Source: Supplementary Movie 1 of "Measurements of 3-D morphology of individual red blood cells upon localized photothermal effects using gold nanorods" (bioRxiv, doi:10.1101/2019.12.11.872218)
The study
The authors place human red blood cells from healthy volunteers, diluted in Alsever's solution, on a coverslip coated with gold nanorods. A focused 808 nm near-infrared laser (beam diameter 8.5 µm, centred on the cell) makes the nanorods heat the cell locally, while optical diffraction tomography, a label-free method, records its 3-D refractive index.

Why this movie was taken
It follows one cell through repeated heating at the lowest laser power used (0.48 mW, estimated maximum 72 °C). The laser is given as a train of 2.3 s pulses with a stated interval of 4.6 s. Three views of the same cell are shown, labelled x-y (lower left), x-z (top) and y-z (right). Colour is refractive index n, from 1.35 (white) through yellow and red to 1.39 (black); higher n means more concentrated haemoglobin. The printed clock runs from 0 to 18 s, with "on" or "off" for the laser. Each tomogram takes about 0.3 s. The length of the black scale bar is not stated.

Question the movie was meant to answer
How, if at all, do the cell's shape, size and refractive index differ between laser-on and laser-off periods, and across repeated pulses?

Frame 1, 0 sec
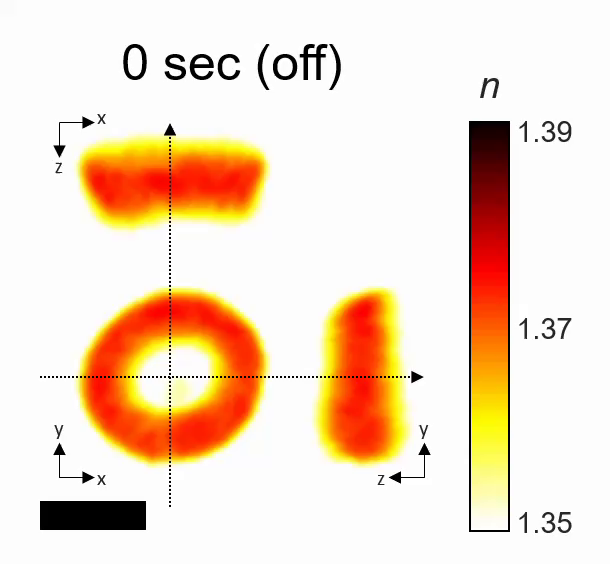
A human red cell is essentially a membrane bag of concentrated haemoglobin, without nucleus or organelles, so refractive index here mostly reports haemoglobin concentration. From other work, its biconcave shape depends on surplus membrane area relative to volume, on the bilayer's resistance to bending, and on an elastic spectrin–actin skeleton tied to the bilayer through band 3–ankyrin and junctional complexes. Water crosses quickly through aquaporin-1, while haemoglobin stays inside unless the membrane is breached. Spectrin begins to unfold near 49–50 °C, so an estimated peak of 72 °C could soften or fragment the skeleton, although brief, localized heating may spare much of it. The pulses test whether the cell deforms and springs back, swells, leaks, or accumulates damage.

With the laser off, the cell is in its baseline state: intact and discoid, with a slightly oval outline. A closed, haemoglobin-rich rim (n about 1.37) surrounds a low-index centre, as expected for a dimpled cell. The side views instead show haemoglobin continuing across the middle, with only a shallow concavity on one face. The x-y plane probably cuts through a dimple, but weaker axial resolution can fill in or blur dimples, so their true depth is uncertain. No bleb or haemoglobin loss is evident.

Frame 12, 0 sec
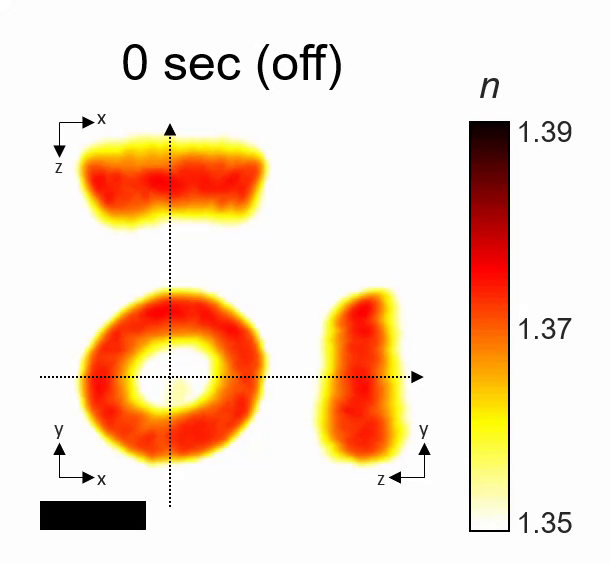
The cell has not visibly changed: it remains in its unheated resting state, with the same oval outline, haemoglobin-rich rim and shallow one-sided concavity. The clock is still at 0 s and even the fine mottling of refractive index within the rim repeats, so this is probably one tomogram held on display. It therefore does not independently show that the cell is stable over time, and how much its shape or index varies without heating is still unknown. A living red cell's membrane is known to flicker by tens of nanometres over milliseconds, but a tomogram taking about 0.3 s would largely average this out.

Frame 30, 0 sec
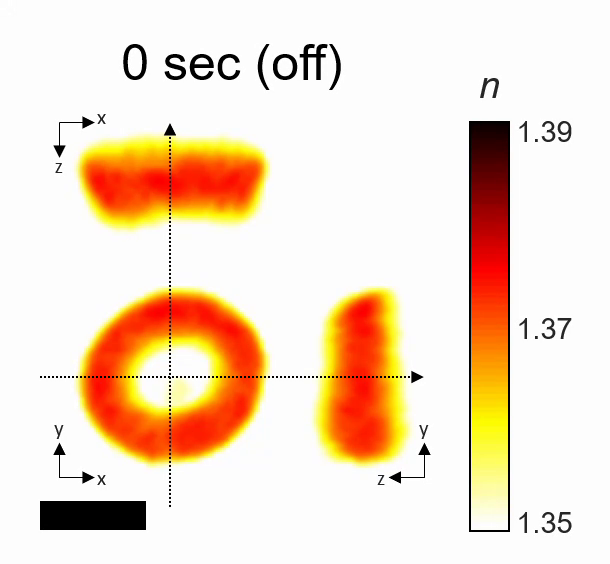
The red cell is still in its unheated resting state, and nothing about its shape or haemoglobin distribution has changed. The clock remains at 0 s with the laser off, and the rim, central dimple and side profiles all repeat, so this is most likely the same tomogram still held on display rather than new evidence of stability.

One resting feature is worth keeping for comparison. The low-index centre contains a faint, off-centre patch only slightly above n = 1.35, which may be the edge of the thin haemoglobin layer between the two faces where it just enters this plane, although reconstruction noise could also produce it. If heating makes the membrane bulge or flatten, this central region should fill in or widen, whereas leakage should lower the index of the rim as well.

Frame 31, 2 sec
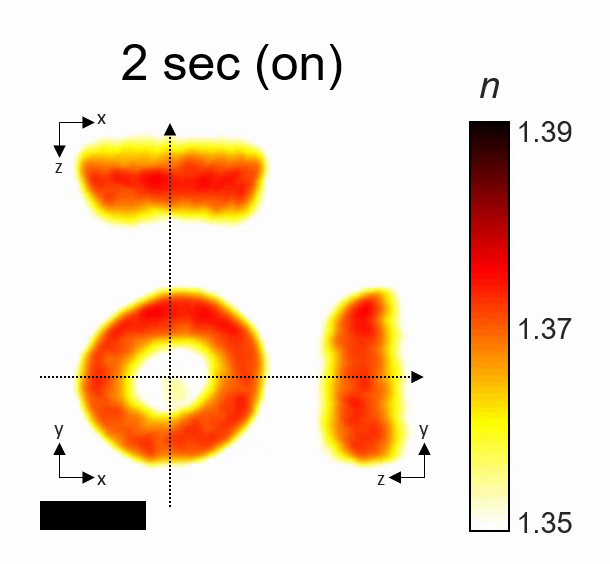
The red cell takes the first heating pulse with its overall form intact, but one side of it responds. In the low-x, low-y part of the rim, refractive index falls by about 0.001–0.002, and the same region draws back on the concave face in both side views. The dimple opens by about 5% in area, mostly toward low y, and the in-plane outline grows by 1–2%. The high-y rim and the core hardly change. No bleb, rounding up or general loss of index appears, which argues against gross membrane failure or substantial haemoglobin loss so far.

A thinner, slightly wider rim on one side is what local yielding of the membrane and spectrin skeleton could produce, and axial blurring would make a thinner rim look paler. Warm water and cytoplasm also have a lower refractive index, but uniform fading alone should pull the outer edge inward, whereas it moves outward. With only one resting tomogram for comparison, ordinary variation could still explain changes this small.

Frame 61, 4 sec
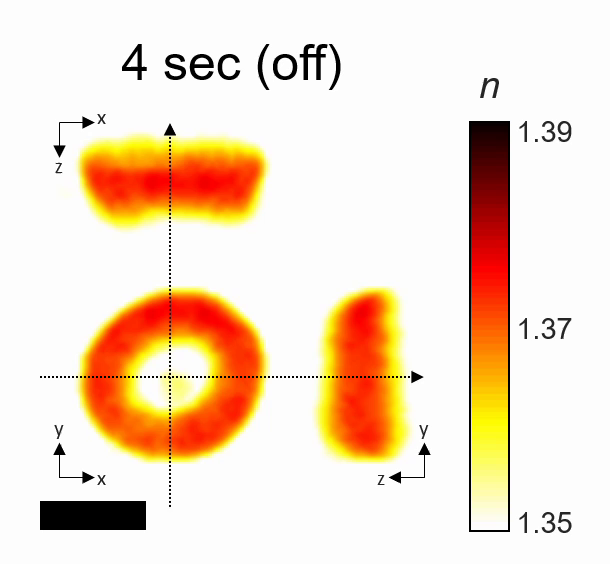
The red cell partly recovers from its first heating pulse. With the laser off, the soft margin on the concave face moves back outward in both side views, but only about half way to its resting position. In plane the cell draws in by about 2%, mostly along y, and ends slightly smaller than at rest. A simple heat-induced drop in refractive index should draw every edge inward during the pulse and let every edge move out on cooling, so this opposite pairing weakens that explanation, though it does not exclude it.

A small elastic change fits better: the warmed cell may have flattened and spread, then relaxed as its spectrin skeleton and membrane readjusted. The low-x, low-y rim stays about 0.001–0.002 below its resting index, while the high-y rim and the central patch are slightly above theirs, so a little haemoglobin-rich cytoplasm may have shifted toward the centre and the high-y side. That pattern does not suggest leakage. One pulse cannot separate changes this small from reconstruction variation.

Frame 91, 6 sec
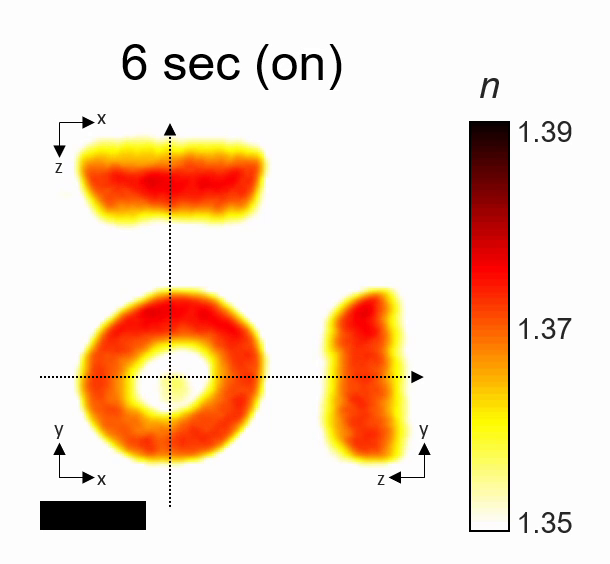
The red cell responds to the second pulse in the same direction as to the first: the in-plane outline and dimple spread by about 1% toward low y, and the low-x side of the rim again loses about 0.001 in index. The repetition makes random variation less likely, though it is still only two pulses.

The axial change is less simple. In x-z the raised rim draws back on the concave face while the centre bulges slightly outward and gains index, so the concavity becomes shallower; cytoplasm may be moving from rim to centre as the warmed membrane and spectrin skeleton flatten. In y-z the concave margin draws back, but the opposite face moves the same way by about a third to a half as much, so part of that apparent thinning is probably displacement of the cell along z, or distortion by heated water.

The high-y rim and central patch persist, without blebs or rounding, so there is still no sign of leakage.

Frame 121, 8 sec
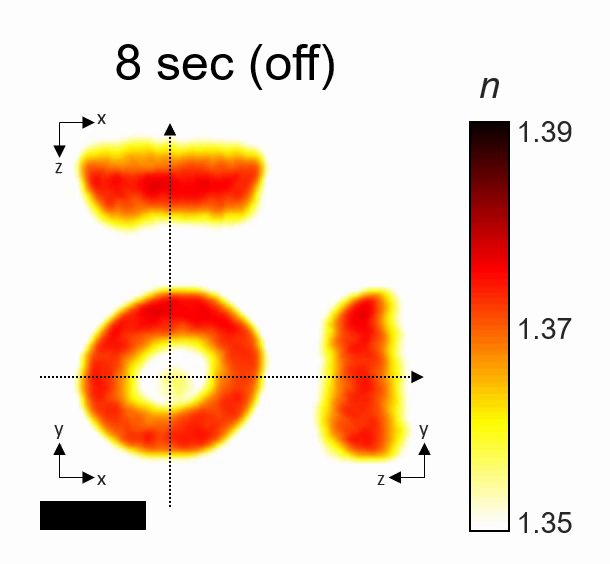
The red cell recovers from its second pulse much as it did from the first. With the laser off, the raised rim thickens again toward the concave face, the x-z concavity deepens, and the low-x and low-y rim regains about 0.002 in index. In plane, the cell draws in at its low-y edge and the dimple narrows from the same side. The x-y plane shows about 2% shortening along y, but the y-z section only about 1%, so the smaller figure is safer.

Thickening with in-plane narrowing suggests that haemoglobin-rich cytoplasm is redistributed as the cooled membrane and spectrin skeleton pull back toward their resting shape. In y-z, however, the opposite face moves part of the way with the concave one, reversing its shift during the pulse, so some of the change is displacement along z rather than thickening. The recovery is lopsided, strongest in the low-x, low-y part of the rim, perhaps because heating or adhesion to the coverslip is uneven.

Two on–off cycles now match, so the response looks largely reversible, although cooling may also shift the optical edge. Rim index rises rather than falls, giving no sign of leakage.

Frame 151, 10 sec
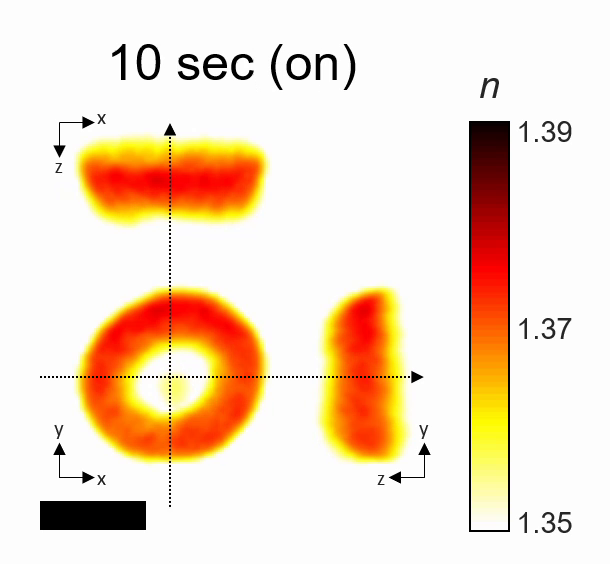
The red cell answers its third pulse by spreading again at its low-y side: the dimple widens toward that side, the opposite edge stays put, and the cell lengthens along y by 1–2%, with the y-z section again giving the smaller value. Three matching pulses, with one edge fixed, argue for reversible deformation rather than drift. Probably the warmed membrane and spectrin skeleton give most where heating is strongest or adhesion weakest.

The concave face draws back too, but in x-z the opposite face and the haemoglobin-rich core shift the same way. Much of the apparent thinning there could therefore be axial displacement, or distortion by heated water. In y-z the opposite face barely moves while the concave face draws back, so local thinning of the low-y rim remains likely.

The low-x and low-y rim drops by about 0.001–0.002 in index, as in both earlier pulses, consistent with warming or local thinning. The rest of the rim changes less and no bleb forms, so leakage is not evident.

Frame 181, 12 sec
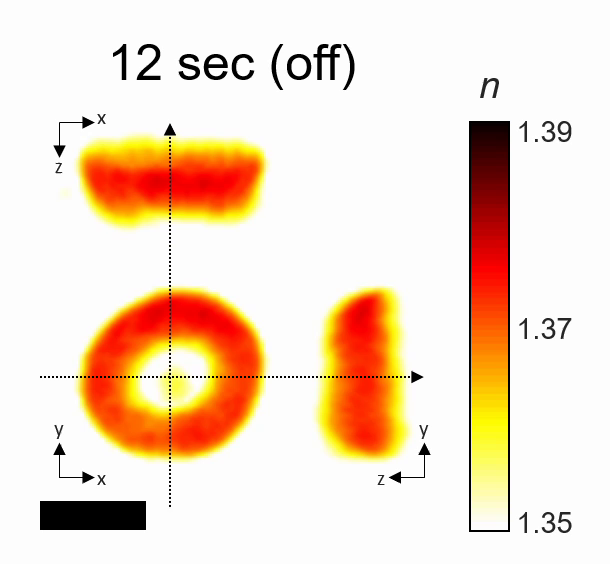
The red cell recovers from its third pulse, again drawing in at the low-y side: with the laser off, the outer edge there retreats by 1–2%, the dimple narrows from the same side and the central patch becomes more distinct. The raised rim thickens toward the concave face in both side views while the opposite face moves little. The low-x and low-y rim regains about 0.001 in index and the haemoglobin-rich core rises by slightly less, as cooling alone could produce.

The return is largely complete by the next tomogram, about 2 s later. In other work, red cells released from stretch or from a pipette recover with time constants of about 0.1–0.3 s (PMC8303182), so elastic recovery would have ample time, but the cell's actual speed is unresolved here.

The cell does not return exactly to its unheated shape. The low-y end of the rim stays drawn back on the concave face in y-z, the outline is 1–2% smaller than at 0 s and the dimple about a tenth smaller in area. The skeleton has therefore probably recoiled for the most part, with a small residual change. No leakage is evident.

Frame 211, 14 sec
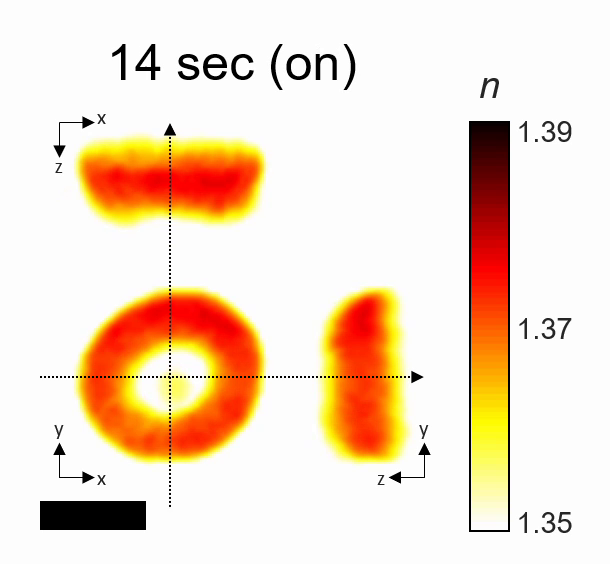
The red cell gives its fourth pulse much the same answer: it spreads by about 1–2% at its low-y side, where the outer edge moves out and the dimple widens, while the high-y edge stays nearly fixed. The raised rim draws back slightly on the concave face, at low x in x-z and along the low-y half in y-z, and the opposite face barely moves, so the axial shift suspected in earlier pulses does not recur.

The concavity does not flatten this time; in the x-z view it is slightly better defined, so my second-pulse reading of a flatter shape does not hold generally. A local yielding of membrane and spectrin skeleton, with cytoplasm pushed sideways, fits better, though uneven warming could still shift the blurred edges optically.

The response does not visibly grow from pulse to pulse, which argues against progressive softening. Refractive index falls again with the laser on, by about 0.001 in the low-x rim and about half that in the core and high-y rim. A drop that reverses at each cooling cannot be haemoglobin leaving the cell; warming of water and cytoplasm, or thinning of the rim, is more likely.

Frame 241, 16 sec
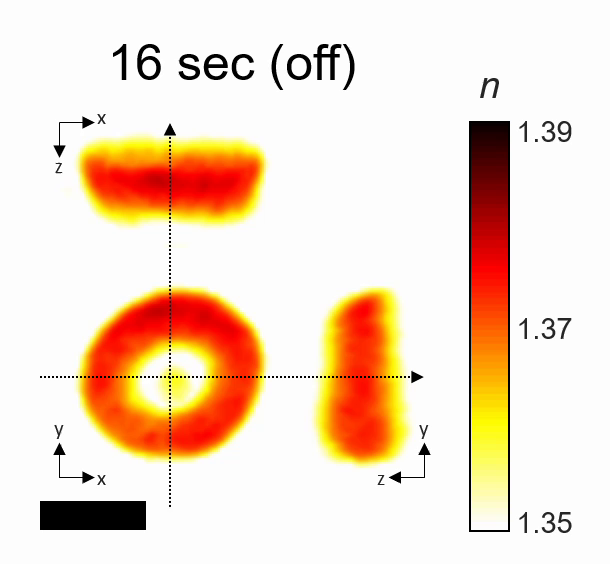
The red cell recovers from its fourth pulse by drawing in its outline by about 2%, at the low-x and low-y edges, while the dimple shrinks by about a tenth and the central patch strengthens. In x-z the thin centre fills out toward the concave face by several percent of the cell's thickness, while the low-x rim does not thicken as it did after earlier pulses. The concavity therefore becomes shallower, and its depth does not track heating consistently. The y-z section displayed here repeats the one from 0 s, so it says nothing about this recovery.

The core, the high-y rim and most of the ring rise in index by about 0.001–0.002, the largest rise so far. Cooling of water and cytoplasm probably contributes, as after earlier pulses, but core and high-y rim now stand above every previous laser-off value. Haemoglobin-rich cytoplasm may be gathering toward the centre and the high-y side, or the cell may have lost a little water; the slightly smaller outline is compatible with that but does not prove it. With four recoveries and no bleb or lasting general index loss, leakage is unlikely.

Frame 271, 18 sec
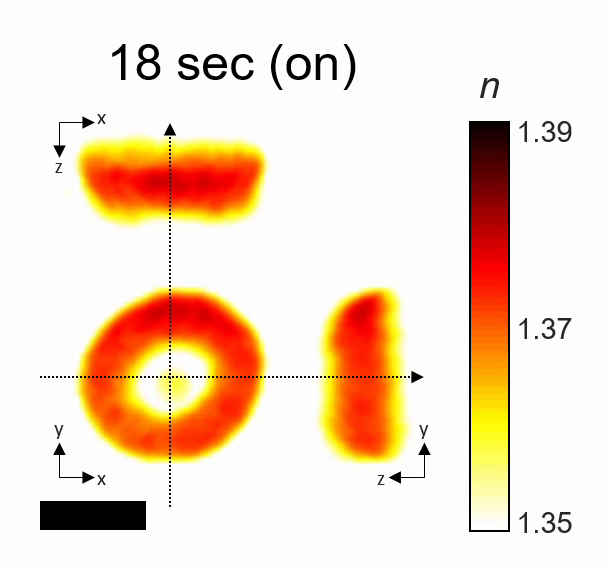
The red cell answers its fifth pulse much as before: its low-y edge spreads by about 1%, the dimple widens toward that side by about a tenth in area and the central patch fades, while the high-y edge stays put. In x-z the concavity sharpens slightly because the centre draws in, and the low-x rim hardly moves. In y-z the cell looks almost the same as during the fourth pulse, with its low-y rim drawn back on the concave face; the view just before repeated the 0 s section, so the movement into this shape cannot be followed. The warmed membrane and spectrin skeleton probably yield locally, though uneven heating could also shift the blurred edges.

The low-x and low-y rim again loses about 0.001 in index, but the core and high-y rim keep nearly all of their raised index with the laser on. Cooling alone therefore does not explain that rise; slight redistribution or water loss remains possible.

Across five pulses, the response neither grows nor brings blebbing, rounding or clear haemoglobin loss. That fits a largely reversible deformation at this power, although recovery from this last pulse is not shown and subtle skeletal damage would be invisible.

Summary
A red cell holds its dimpled shape through surplus membrane, bilayer bending resistance and an elastic spectrin–actin skeleton, while the haemoglobin sealed inside sets its refractive index. At 0 s, unheated, this cell has a closed haemoglobin-rich rim around a low-index centre. During each of five pulses (2, 6, 10, 14 and 18 s), the low-y edge spreads by about 1–2%, the dimple opens toward that side, and the low-x, low-y rim loses about 0.001–0.002 in index. In most pulses this rim also draws back on the concave face. With the laser off (4, 8, 12 and 16 s), the outline narrows and index rises again. The warmed membrane and skeleton probably yield locally and recoil, although heated water could lower the index and shift the blurred edges.

Recovery is not quite complete. At 8, 12 and 16 s the outline is 1–2% smaller than at 0 s and the dimple 10–16% smaller in area, while the core, high-y rim and central patch have gained about 0.003 in index by 16–18 s. No bleb, rounding or clear haemoglobin loss appears. The y-z section at 16 s repeats that of 0 s, so it is not evidence of a full return.

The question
The movie answers partly. The cell keeps its dimpled form in both states. With the laser on, it is consistently slightly broader in plane, with a wider dimple and lower index on the low-x and low-y side of its rim; the core and high-y rim switch less, and not at every pulse. Because the drop reverses each time, it cannot be leakage. Across pulses the response does not grow, but beneath it index creeps upward and the outline and dimple shrink slightly, in both on and off states. These differences are small, come from one cell without an unheated time course, and cannot be fully separated from optical effects of heating. Some apparent movement is displacement: the x-y and y-z views at 8 s disagree by 1–2% of the diameter. Another cell recorded in the study moves as a whole by about 2% of its diameter during its early pulses.

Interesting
First, the slow rise of index in the core and high-y rim with a slightly smaller outline could mean mild water loss, or haemoglobin moving from the low-x, low-y rim, which is paler than at rest in every later tomogram. Other recordings in the study put this in context. In one, index also creeps up, but the dimple fills and a bulge grows. In another, the cell rounds up within one pulse, its index climbs off the scale, and it then fades to background by 14 s, which is what leakage looks like here. This cell may show a faint early form of the first, but confidence is low. Total haemoglobin mass and volume from full tomograms, with unheated controls, would test it.

Second, the central patch is faint at 0 s and strengthens with each later recovery, fading a little during every pulse after the first. The thin central layer may have thickened or shifted along z, a small lasting shape change. I am fairly sure of the trend, not its cause. Dimple depth tracked through many z planes for minutes after heating would test this.

Third, one side of the rim responds most although the laser is centred. Uneven adhesion, nanorod density or skeletal stiffness could explain this; I am fairly sure of the asymmetry. Mapping nanorods and adhesion, moving the beam, and heating cells with crosslinked skeletons would discriminate, with fixed cells exposing any optical contribution.

